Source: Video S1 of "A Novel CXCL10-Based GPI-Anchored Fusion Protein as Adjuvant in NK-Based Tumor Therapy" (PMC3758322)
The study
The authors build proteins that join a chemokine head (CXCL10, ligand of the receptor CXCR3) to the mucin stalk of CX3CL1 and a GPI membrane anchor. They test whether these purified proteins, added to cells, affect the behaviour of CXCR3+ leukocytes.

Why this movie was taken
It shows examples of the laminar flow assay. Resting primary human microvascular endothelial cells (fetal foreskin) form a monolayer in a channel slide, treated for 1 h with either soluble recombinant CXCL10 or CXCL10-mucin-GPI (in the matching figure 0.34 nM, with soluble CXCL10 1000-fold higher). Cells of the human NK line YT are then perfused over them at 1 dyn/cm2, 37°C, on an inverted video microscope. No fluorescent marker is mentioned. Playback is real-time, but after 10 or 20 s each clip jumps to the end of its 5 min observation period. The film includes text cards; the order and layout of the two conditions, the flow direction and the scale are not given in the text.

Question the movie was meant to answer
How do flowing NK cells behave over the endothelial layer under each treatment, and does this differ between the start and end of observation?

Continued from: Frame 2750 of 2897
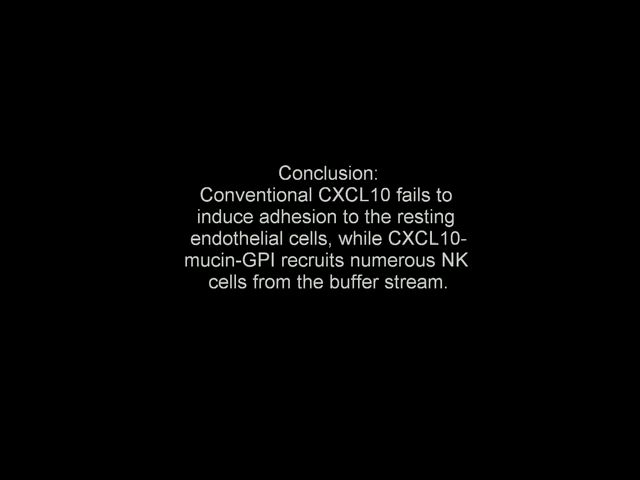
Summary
YT natural killer cells flow over resting microvascular endothelium; to stop, they must form bonds faster than drag breaks them. On soluble CXCL10 they only stream past: none slows or stops in about 10 s at the start or 10 s after 5 minutes (up to frame 1106). Membrane-anchored CXCL10-mucin-GPI probably supplies a grip, a CXCR3 signal, or both. In its opening excerpt (frames 1362–1958, about 20 s), captured cells rose from about three to fourteen. Many crept, braked or slipped while others streaked past, as expected if few bonds were breaking and re-forming. After the cut to "after 5 minutes", roughly 60 cells were held as singles and clumps (frames 1966–2350, about 13 s). About four in five moved less than a tenth of a diameter over 7 s by frame 2186, so they were firmly arrested. A minority still crept, arrived or left. Average net accumulation across the period was about a quarter of the initial pace. The endothelium stayed continuous and unaligned, so capture needed no visible remodelling. Whether integrins, CXCR3 signalling or mucin contacts hold the cells cannot be seen.

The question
The movie answers it for one field per condition. With soluble CXCL10, NK cells pass without braking, rolling or stopping, and start and end look alike; the few refractile bodies hold the same places throughout and are probably part of the layer. With CXCL10-mucin-GPI, NK cells are captured within seconds, at first often creeping (1362–1942), and near the end many more are present and most stay fixed under continuing flow (1966–2342, especially 2186). The closing card (2750) agrees. Somewhat fewer cells streamed past in the soluble condition (about 16 against 21 streaks in view at the start), too small a difference to explain none against dozens. The movie gives no replicate and no untreated control, and does not separate stalk, anchor and chemokine head.

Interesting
First, captured YT cells may recruit others. One fast cell ran into an arrested cell and was creeping just downstream a moment later (2342), another slowed abruptly on passing one (2186), and late cells form clumps. I am fairly sure of these contacts, less sure that contact causes capture or that clumps did not arrive preformed. Perfusing dispersed, differently labelled cells in sequence and tracking first contacts would test this.

Second, neighbouring cells differ in holding strength: some creep, slip several diameters and rebind (1574), or speed up while most are arrested. CXCR3 or integrin levels may vary between YT cells, or anchored protein between endothelial cells. I am confident of the difference, not its cause. Tracking cells sorted by CXCR3, with integrin or Gi blockade, would separate these.

Third, capture is uneven: thirteen of fourteen early cells lie over one half of the sheet (1942), although passing streaks are about equally frequent over both, and late cells still leave sparse areas (2186). Patchy fusion-protein insertion is my first guess, but the streaks do not isolate cells skimming the wall. I am fairly sure of the pattern, unsure of the cause. Imaging tagged protein alongside near-wall cell flux, then reversing flow, would discriminate.

